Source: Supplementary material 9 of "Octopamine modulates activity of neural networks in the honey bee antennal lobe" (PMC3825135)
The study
The authors image calcium in olfactory projection neurons of living, restrained forager honey bees (Apis mellifera carnica), with and without odor, before, during and after bathing the brain in octopamine.

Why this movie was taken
It is one of a set of example recordings, most likely an odor response to 1-hexanol, 2-heptanone or 1-nonanol, in one of four conditions: before treatment, 1 mM octopamine, 10 mM octopamine, or saline wash. Which odor and condition is not labelled; file order hints at 1-nonanol in 10 mM octopamine, but this is unsure. Projection neurons of the right antennal lobe were backfilled with the calcium dye Fura2-dextran. Each patch on black is probably one glomerulus, false-colored by its calcium signal (340/380 nm ratio); in the paper's color scale dark blue is low and red is high. Odor recordings were made at 5 Hz with about 6 s before a 2 s odor pulse; the movie's playback rate is not stated. No clock or scale bar.

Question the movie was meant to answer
How does the calcium signal in each glomerulus behave over the recording, and does it differ between glomeruli?

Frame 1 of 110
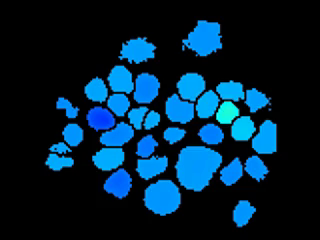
These are glomeruli of a forager's right antennal lobe, the bee's first olfactory relay. In each glomerulus, axons of olfactory receptor neurons, thought to express the same receptor type, synapse onto projection neurons, while local interneurons, many of them GABAergic, link glomeruli and shape their output. Only projection neurons carry Fura2, so a rising 340/380 ratio reports calcium entering their dendrites as they are excited; each patch appears to be one glomerulus with its signal averaged across it. An odor normally excites a particular combination of glomeruli and inhibits others. Octopamine, which in bees signals arousal and reward, may change that pattern directly or through local interneurons; the recording probes how each glomerulus behaves, although its odor and treatment are uncertain.

The network is probably at rest before odor. Most of the roughly thirty glomeruli share a similar, fairly low signal, but one is clearly higher, with a moderately raised neighbor, and another, on the opposite side of the group, is lowest. This unevenness fits spontaneous activity, known in bee projection neurons without odor, driven by receptor input and local circuits. One frame cannot separate such fluctuation from noise or lasting differences in baseline, so later frames must show whether these glomeruli keep their levels.

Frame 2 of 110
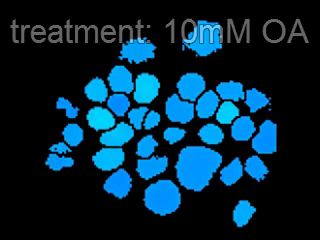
The movie's label now shows that this lobe is bathed in 10 mM octopamine, which settles the treatment left uncertain in my first note. Projection neurons still appear to fluctuate independently. The glomerulus that was lowest is now among the highest, so its low level was not a fixed baseline, and a few glomeruli on its side of the lobe rose with it. On the other side, the highest glomerulus fell slightly but stays raised, while its moderately active neighbor dropped back to the common level. Most others barely moved, which argues against a lobe-wide shift such as bee movement.

Probably these are brief bursts of spontaneous input and their decay, shaped by local inhibition. In bees, the octopamine receptor AmOA1 has been found mainly on GABAergic local interneurons, so octopamine may alter that inhibition. One step cannot show an octopamine effect or exclude noise, and nothing yet looks like a coordinated odor response.

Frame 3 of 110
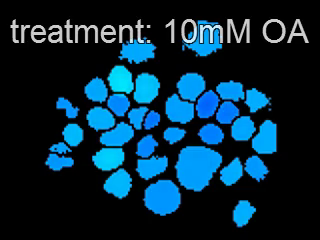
Projection neurons are still fluctuating glomerulus by glomerulus, with no common odor response. The glomerulus that was highest in the first frame has now fallen below the common level, so its raised signal was not a fixed baseline either. Two adjoining glomeruli dropped with it, as did two small ones near the middle of the lobe. On the opposite side, one glomerulus rose from the common level to become the highest. Of the group raised there a frame ago, two stay high and two have mostly fallen back.

The neighboring drops could reflect shared inhibition from local interneurons, but scattered light between adjacent glomeruli or slight tissue movement could also link them. The mixed directions argue against uniform bleaching or a lobe-wide calcium change. Because levels reverse within one or two frames, measurement noise may contribute substantially; spontaneous activity remains a guess, and nothing here isolates an effect of octopamine.

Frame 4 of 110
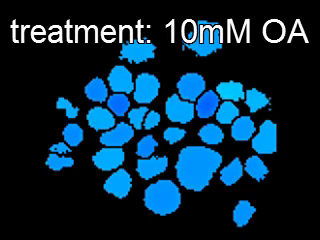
Projection neurons show no lasting or coordinated response; the raised glomeruli have mostly returned to the common level. All three that stood out on one side of the lobe, including the highest, fell back together, while two others there dropped lower. On the opposite side, one glomerulus rose to become the highest. Of the three neighbors that dipped together there, two recovered and one stays low. That split weakens the idea of one inhibitory input or tissue movement holding all three down.

If each frame is one 5 Hz sample, these reversals take about 0.2 s. Calcium bound to Fura2 in neurites usually clears more slowly, so complete single-step falls probably contain much measurement noise. The two largest glomeruli barely changed, but so did several of the smallest, so size alone does not decide how much a glomerulus fluctuates; ongoing drive or dye loading may. The persistently low glomerulus is a better candidate for real reduced activity, but two frames are too few to show inhibition or an octopamine effect.

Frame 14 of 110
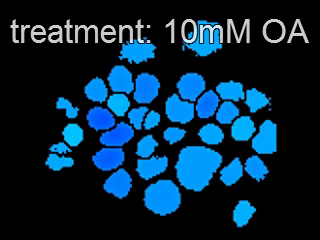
Projection neurons still show local fluctuations rather than a joint odor response, although neighboring glomeruli sometimes move together. One frame ago, three adjoining glomeruli on one side, including the two that were highest at the start, jumped together to the top of the range, and by now they have fallen back in one step. Shared receptor input could raise them together, but so quick a fall also suggests noise, scattered light or movement.

Across the lobe, one small glomerulus in the middle of a cluster climbed from low to strongly raised, dipped below the common level and is now slightly raised again, which is less smooth than calcium clearing after a single burst. An immediate neighbor peaked just before it, then dropped to among the lowest, along with two glomeruli bordering it in a row. One of these sank gradually over about four frames, as lost receptor drive or shared inhibition could cause; the other two fell mostly in the last step, so noise may contribute. The largest glomerulus hardly changed.

If frames are 5 Hz samples, odor is still about 3 s away, so this is probably background activity in octopamine; without the untreated recording, octopamine's contribution is unknown.

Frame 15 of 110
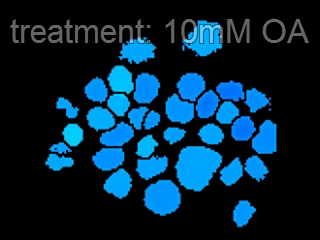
Projection neurons still show no shared odor response, and the dip along the row of bordering glomeruli proved brief. All three recovered in one step, the lowest to slightly above the common level and the others close to it. Calcium can rise this fast when firing resumes, so release from a short inhibition is possible; one of them had sunk gradually, as clearing calcium would, but the abrupt falls of the other two would require unusually quick clearing. Noise or a shared optical artifact therefore remains a strong alternative to inhibition.

The small glomerulus beside them stayed raised, and one at the lobe's edge remains the highest, even slightly higher. Such persistence is what continuing spontaneous input, or slowly clearing calcium, should produce. A neighbor of the small glomerulus has just risen to match it, which could reflect shared excitation or scattered light. On the opposite side, two glomeruli fell while the largest glomerulus hardly changed, so activity has not shifted across the whole lobe.

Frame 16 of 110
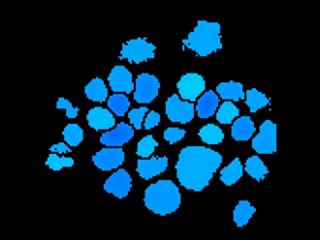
Projection neurons show no shared odor response, and the two glomeruli that looked persistently raised have lost most or all of their signal. The small one inside its cluster dropped in a single step to among the lowest, and the neighbor that had risen to match it returned to the common level. Clearing calcium should decay gradually and not undershoot, so noise, or noise on top of a real rise, explains the small glomerulus better than a burst and slow decay. The one at the lobe's edge fell only to about the common level, so a real transient ending there is still possible.

Across the lobe, one glomerulus rose abruptly to become the highest and two others nearby rose less, while one immediately beside it stayed low. This could be local excitation, but one frame cannot establish it. Neither the largest glomerulus nor the lobe's average level changed much, so overall drive to the lobe appears steady.

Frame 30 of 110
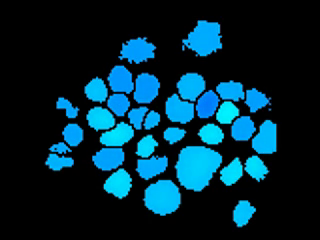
Projection neurons may be starting to respond together: the largest glomerulus, which had hardly changed so far, rises through four consecutive frames, along with the large round one beside it, a pair on its other flank and an isolated one beyond. Noise is a weaker explanation for the largest, because it had been among the steadiest and now stands far above its earlier range. At 5 Hz this is about 5.8 s, close to the expected odor pulse, so receptor input is a plausible cause. The lobe's opposite end stays near its common level, so this is not a uniform shift, though tissue movement could still affect one side. The rise is small and needs to persist.

Earlier in the interval, three adjoining glomeruli beyond the largest, including the two highest at the start, stood raised together for about four frames (0.8 s), as shared input could cause, and a curved glomerulus across the lobe later stayed raised for over a second. Both are better evidence for ongoing spontaneous drive than the earlier flickers. Beside the raised three, one glomerulus climbed to the highest level so far while its neighbor sank, then they swapped. Reciprocal inhibition through local interneurons could do this, as could slight movement between them. Octopamine's part remains unknown.

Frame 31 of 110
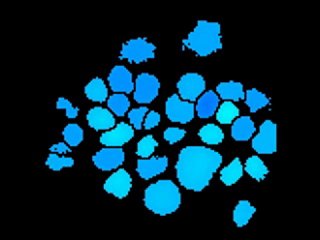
Projection neurons show no visible calcium change in any glomerulus: the largest one, the round one beside it and their raised neighbors all hold exactly the level of the previous frame, and the low ones stay low. Earlier, at least a few glomeruli shifted at every step, through activity or noise, so some thirty holding still together is not biology. The movie almost certainly repeats one calcium sample here.

This frame therefore cannot count as evidence that the small joint rise persists, and a receptor-driven odor response remains only a possibility. No earlier step holds still in this way, so the repeat shifts my timing by only one sample, about 0.2 s, and the durations I gave for earlier raised and low phases stand.

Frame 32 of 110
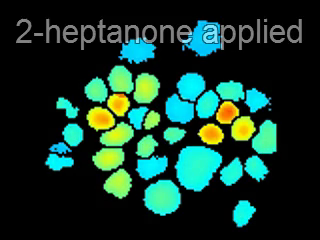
Projection neurons now respond together to odor. The movie's label names it as 2-heptanone, settling the identity left uncertain earlier; workers secrete it from their mandibular glands, and it has long been proposed as an alarm pheromone, though that role is disputed (PMC3472974). Receptor neurons probably release acetylcholine onto projection neuron dendrites, and calcium enters through nicotinic receptors and voltage-gated channels.

The rise is abrupt, complete within one 0.2 s step and far larger than the earlier flicker. Two separate clusters respond most: a trio on one side and a group across the lobe. Some strong responders were low just before, so resting level does not predict tuning. The two large glomeruli rise only modestly, so my suggestion that their earlier small rise began the odor response now looks wrong.

Every glomerulus rises at least slightly and none falls. Weak rises could be broad excitation or scattered light from strong neighbors, whereas the uneven pattern argues against movement alone. In the authors' untreated recording of this lobe, the same odor lowers calcium in two glomeruli beside the trio and excites the two large ones more strongly relative to the other responders. Octopamine may therefore have changed lateral inhibition or input here, but one bee and one trial per condition cannot establish that.

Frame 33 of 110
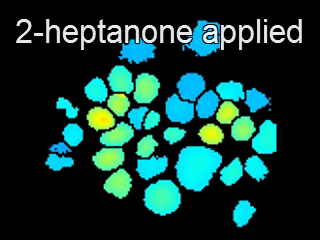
Projection neurons still carry the 2-heptanone response, but it is already weaker. The strongest trio falls markedly, unequally enough that one glomerulus across the lobe now leads, while the same two clusters remain the most active. This persistence supports a real odor pattern.

Calcium entry has probably slowed as firing passes its onset peak. GABAergic local interneurons, recruited a little after receptor input arrives, could cut firing, and receptor adaptation could contribute. If odor is still flowing, as the label suggests, this is a phasic response rather than simple odor offset.

Weak glomeruli, including three beside the strong trio, also dip, whereas several active ones below the other cluster fall less. The shared drop suggests that scattered light or movement inflated part of last frame's broad rise; the unequal decline leaves room for local inhibition. Each glomerulus still behaves as a single unit: its center-to-edge gradient keeps the same shape and only scales with the overall signal, so it does not show calcium entering one part of the glomerulus more than another.

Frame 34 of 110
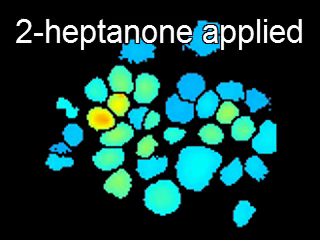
Projection neurons now split the 2-heptanone response into two time courses. In the trio, calcium keeps falling, most steeply in the glomerulus nearest the large one. Across the lobe, two adjoining glomeruli rise again and now lead, so my last note's picture of a generally weakening, phasic response fits the trio better than the whole lobe.

Opposite changes argue against a lobe-wide cause such as bleaching or fading odor supply. Projection neurons in the rising pair probably still receive strong receptor input, so calcium entry outpaces clearance, while the trio's receptors may adapt faster or its projection neurons may receive stronger GABAergic inhibition.

The split is not simply between clusters: below the rising pair, another strong responder drops, while a few weak glomeruli on the trio's side also sink. The pair's rise is modest enough to include noise and must persist. Octopamine could shift this balance, but this recording alone cannot show it.

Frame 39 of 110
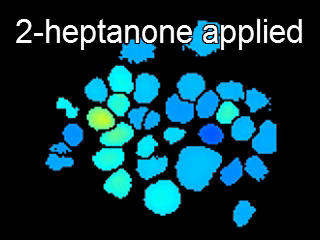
Projection neurons are letting the 2-heptanone response decay at different rates, although the label still reads as odor applied. The rise in the leading pair did not persist: the stronger one falls slowly enough to stay the most active, while its partner zigzags from frame to frame on the way down, so its rise a few frames ago was probably part of that alternation. This corrects my last note's contrast between a rising pair and a fading trio. Most other glomeruli sink too, so response onset was probably the shared peak, with receptor adaptation and recruited inhibition then reducing calcium entry.

The trio has come apart. One member stays raised, another flares for one frame and then returns to about the common level, while the one nearest the large glomerulus sinks step by step through five frames to become the lowest of all. That sustained, local fall suggests excitation followed by inhibition, perhaps GABAergic, better than the earlier flickers did. It ends only modestly below its pre-odor level, however, still within its resting swings, so it may simply be returning to a low resting state. Octopamine's contribution remains unresolved.

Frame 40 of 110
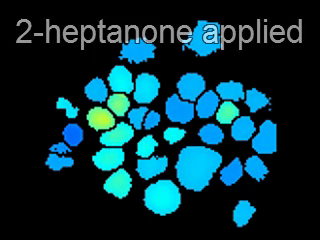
Projection neurons keep part of the 2-heptanone response as the odor pulse probably ends. The fading label suggests offset, about eight frames after onset, which is near the expected 2 s at 5 Hz. The most active glomerulus holds its level and the surviving member of the trio stays raised. This could reflect lingering odor and receptor firing, or calcium clearing slowly from the dendrites, so signal here need not mean continued firing.

The trio member that had sunk lowest recovers in one step to about the level of its weak neighbors. Release from inhibition could do this, but so abrupt a return means noise probably exaggerated its low point, weakening my last note's case for GABAergic inhibition after excitation. Beside the leader, one strong responder rises while another falls slightly, and a weak glomerulus at the lobe's edge becomes the lowest. These mixed, single-step changes resemble the pre-odor flicker, so they show neither an offset response nor an octopamine effect.

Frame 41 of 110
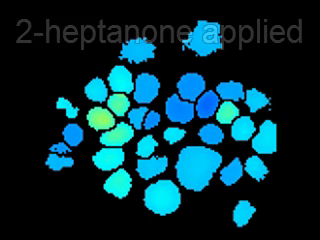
Projection neurons still hold the residual 2-heptanone pattern as the label fades further, so the response probably outlasts the pulse. The leading glomerulus and the strong responder beside it dip only slightly, and the surviving trio member holds steady. Slowly clearing calcium would give this gentle decline, although lingering odor or receptor firing could too.

Around that survivor, weaker glomeruli change in opposite directions. Those toward the middle of the lobe fall, one becoming the lowest of all, while several along the outer edge rise. Local interneurons could suppress one group while the other is released from inhibition, but a slight tissue shift could also create such a side-to-side split. The steady survivor and nearly unchanged large glomeruli argue against a lobe-wide shift.

The previously lowest glomerulus, across the lobe, partly recovers, so its low point was brief. These changes are about as large as the pre-odor flicker and must persist before they suggest an offset response.

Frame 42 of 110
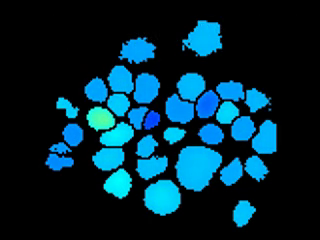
Projection neurons now lose much of the residual 2-heptanone response together, just as the label disappears. The leading glomerulus drops but stays highest, while the strong responder beside it and the surviving trio member fall to near the common level. Because responders in both clusters sink while the two largest glomeruli barely change, reduced receptor drive after odor offset is a plausible cause, with calcium entry falling below clearance. The unequal drops could reflect different receptor offset or inhibition, although such steep single-step falls probably include noise or a shared optical shift.

The weak glomeruli along the outer edge that rose a frame ago also fall back, so my suggestion of release from inhibition there now looks unlikely. A small glomerulus beside the leading cluster sinks to the lowest level, well below its pre-odor range. It was strongly excited at onset and has been declining almost steadily through the pulse, so this is less likely to be flicker. Inhibition after odor is known in bee projection neurons and could account for it, provided the low level persists.

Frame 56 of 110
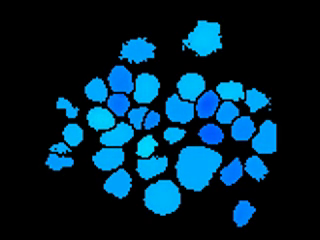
Projection neurons have almost finished clearing the 2-heptanone response, and the lobe is returning to its pre-odor pattern. The leading glomerulus declines slowly across most of this interval, about 3 s if each frame is a 5 Hz sample, and ends only slightly above the common level. Calcium pumped out of the dendrites and released slowly from Fura2 would give such a smooth decay, although fading receptor input could prolong it. Two others lower in its cluster also stay raised for a second or more and end near the common level, but less steadily.

Several responders now undershoot. The small glomerulus beside the leading cluster falls further, stays clearly below its pre-odor level for about a second, and recovers only gradually. On the trio's side, one trio member and a glomerulus adjoining it stay low for more than a second before partly recovering, and the latter is low again now. These phases outlast most flicker, and the authors' untreated recording of this lobe shows the same small glomerulus going low after this odor, for longer. GABAergic inhibition after odor is therefore a good explanation there, although loss of receptor drive below its resting rate could also do it. The largest glomerulus barely changed.

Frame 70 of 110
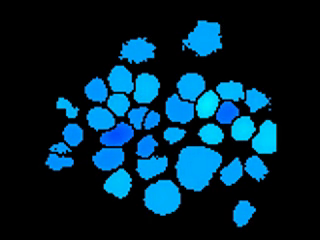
Projection neurons have returned to glomerulus-by-glomerulus activity, and the clearest event is in one glomerulus near the lobe's edge, on the large glomerulus's side. It rises early, peaks mid-interval and is still moderately raised, about 2.4 s later if frames are 5 Hz samples. Renewed spontaneous receptor input or release from inhibition could keep calcium entering; a delayed odor effect is possible, but no odor label is showing. Scattered light alone is unlikely, because its neighbors swing up and down while it stays high.

Across the lobe, a small glomerulus that began raised holds for several frames, then sinks stepwise below the common level, as clearing calcium would at first. A brief early rise in many glomeruli on both sides mostly vanishes within three frames, so shared noise or movement competes with synchronized firing.

The two glomeruli that were lowest are now raised, which gives no support for lasting inhibition after odor. The largest one hardly changed.

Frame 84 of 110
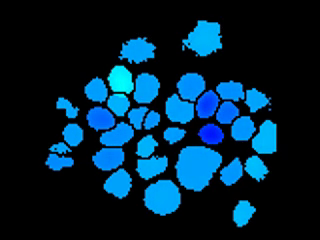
Projection neurons in one glomerulus, the trio member bordering the largest, fire the strongest event seen outside the odor response. Its calcium climbs over two to three frames, holds a peak for two frames at about half the height of its own odor response, and falls back to the common level within two more. It then keeps sinking and ends as the lowest in the lobe, having stayed low for eight frames, about 1.6 s if these are 5 Hz samples. The stepwise rise and fall fits a spontaneous burst of receptor input far better than noise. GABAergic inhibition recruited by the burst, or a lapse in ongoing drive, could then lower calcium.

A few neighbors rise slightly at the peak, through shared input or scattered light, but they do not follow the low phase: one stays near the common level until it drops at the end, while another falls and recovers earlier. That argues against movement. Across the lobe, the curved glomerulus rises only in brief steps and falls back, while another becomes the highest only at the end.

The largest glomerulus holds steady. Odor is long over and no label is showing, so the burst and low phase are probably background activity. In the authors' 1 mM octopamine recording the same glomerulus also bursts without odor, so it may be prone to spontaneous firing.

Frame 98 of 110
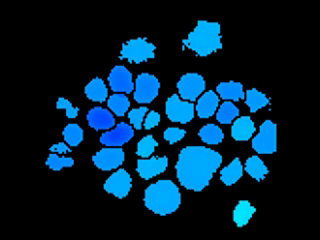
Projection neurons in the glomerulus bordering the largest recover from the low phase. Its calcium stays low for four more frames, climbs to near the common level over the next three or four, then swings and partly sinks again. A stepwise recovery fits returning receptor drive or waning GABAergic inhibition better than noise, which supports my last note's view of a real fluctuation.

Several glomeruli beyond it, toward the lobe's edge, including the other two trio members, rise together midway and largely fall back by the end. One goes from low to strongly raised and stays up for about seven frames (1.4 s at 5 Hz); another peaks as the highest and stays mostly raised for about nine. Such duration makes shared spontaneous excitation more likely than flicker, but because they adjoin, scattered light or slight movement could help link them.

Across the lobe, the glomerulus that led last frame fell within two frames and then swung both ways, so its peak was probably flicker. Three of its neighbors jumped together for only a frame or two. Two adjoining ones end lowest, one of them already low for three frames, and an isolated one becomes highest, too recently to interpret. The largest holds steady, so there is no lobe-wide shift and no sign of a delayed odor response.

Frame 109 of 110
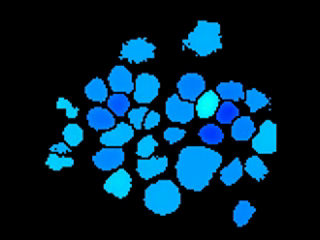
Projection neurons end the recording in background activity, with no renewed odor pattern and a steady largest glomerulus. The clearest slow rise is in a small glomerulus at the outer edge, away from the large one: it goes from slightly low to raised and holds for five frames, about 1 s, as returning receptor input could cause. Within the nearby cluster, a strong 2-heptanone responder swings up and down almost every few frames and ends low, which is probably mostly noise.

The glomerulus bordering the largest did not keep its recovery: it is below the common level in most of these frames, rises briefly to it twice, and ends joint lowest. Its receptor drive may be intermittent, or inhibition may return, but the single-frame rises suggest that noise rides on the low phase. Another trio member falls to match it in the last frames. One near them leaps from low to highest over the last two steps, probably much noise. The isolated glomerulus's peak and the adjoining pair's low both proved brief.

Across the movie, 2-heptanone clearly recruited some glomeruli more than others; octopamine's contribution cannot be read from this recording alone.

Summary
In each glomerulus of the bee's right antennal lobe, receptor neurons excite projection neurons, and local interneurons, many GABAergic, shape the output. Fura2 in the projection neurons reports their calcium. The label shows the lobe was in 10 mM octopamine.

Times assume 5 Hz, with frame 31 counted as a repeat of frame 30. For the first 6 s (frames 1–31), glomeruli fluctuated mostly separately, a mixture of probable spontaneous activity and noise. At frame 32 (about 6.0 s), labelled 2-heptanone, calcium rose abruptly, most in a trio on one side and a group across the lobe. The response began falling within a frame or two, as receptor adaptation and recruited inhibition could cause. The label faded at frames 40–42 (about 8 s), when much of the remaining signal dropped. One glomerulus decayed slowly until about frame 56 (11 s), while a few others went below their resting level for a second or more. Background activity then continued to the end (about 21.5 s), including one strong burst without odor in a trio member (frames 71–74), half as high as its odor response, followed by a long low phase.

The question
The movie clearly shows that glomeruli differ in response strength. At frames 32–33 the trio and the opposite group rose far more than three neighbors beside the trio, and the largest glomerulus rose modestly. They also differ in decay: one trio member had dropped to the lowest by frame 39, whereas the leader across the lobe was still highest at frame 42.

The movie answers only partly for background activity. Single-step reversals (frames 2–4, 14–16) look largely like noise. Slower changes, such as the burst and low phase (frames 71–88) and a joint rise near the trio (frames 89–97), are better candidates for real activity, and successive frames are correlated on average, unlike independent noise. It cannot show octopamine's effect by itself, but the authors' matching recordings of this lobe allow a first comparison.

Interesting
First, the leader stayed raised after the label disappeared, while another glomerulus, strongly excited at onset, fell well below rest (frames 42–46). That undershoot also appears in the untreated and 1 mM recordings, so I am fairly sure it is real; its cause, inhibition or lost receptor drive, is open. Receptor-axon imaging and GABA receptor block could separate these.

Second, no glomerulus fell at odor onset (frame 32), whereas one fell at onset both before treatment and in 1 mM octopamine. It did not fall after wash either, so weaker inhibition from octopamine and slow change over the experiment both fit. The two large glomeruli responded weakly here, about a quarter to a third of the leader's rise, but about a half to two thirds before treatment and nearly equal after wash, as a reversible octopamine effect would look. My confidence is low with one bee and one trial per condition; more bees, repeated pulses and saline-only controls would test it.

Third, glomeruli that responded strongly to odor also fluctuated most at rest (rank correlation about 0.8), and size did not matter. Shared excitability is possible, but dye loading or signal scaling could give the same link, and one weak responder fluctuated most of all. My confidence is low. Long odor-free recordings, noise measurements and projection neuron electrophysiology would test it.

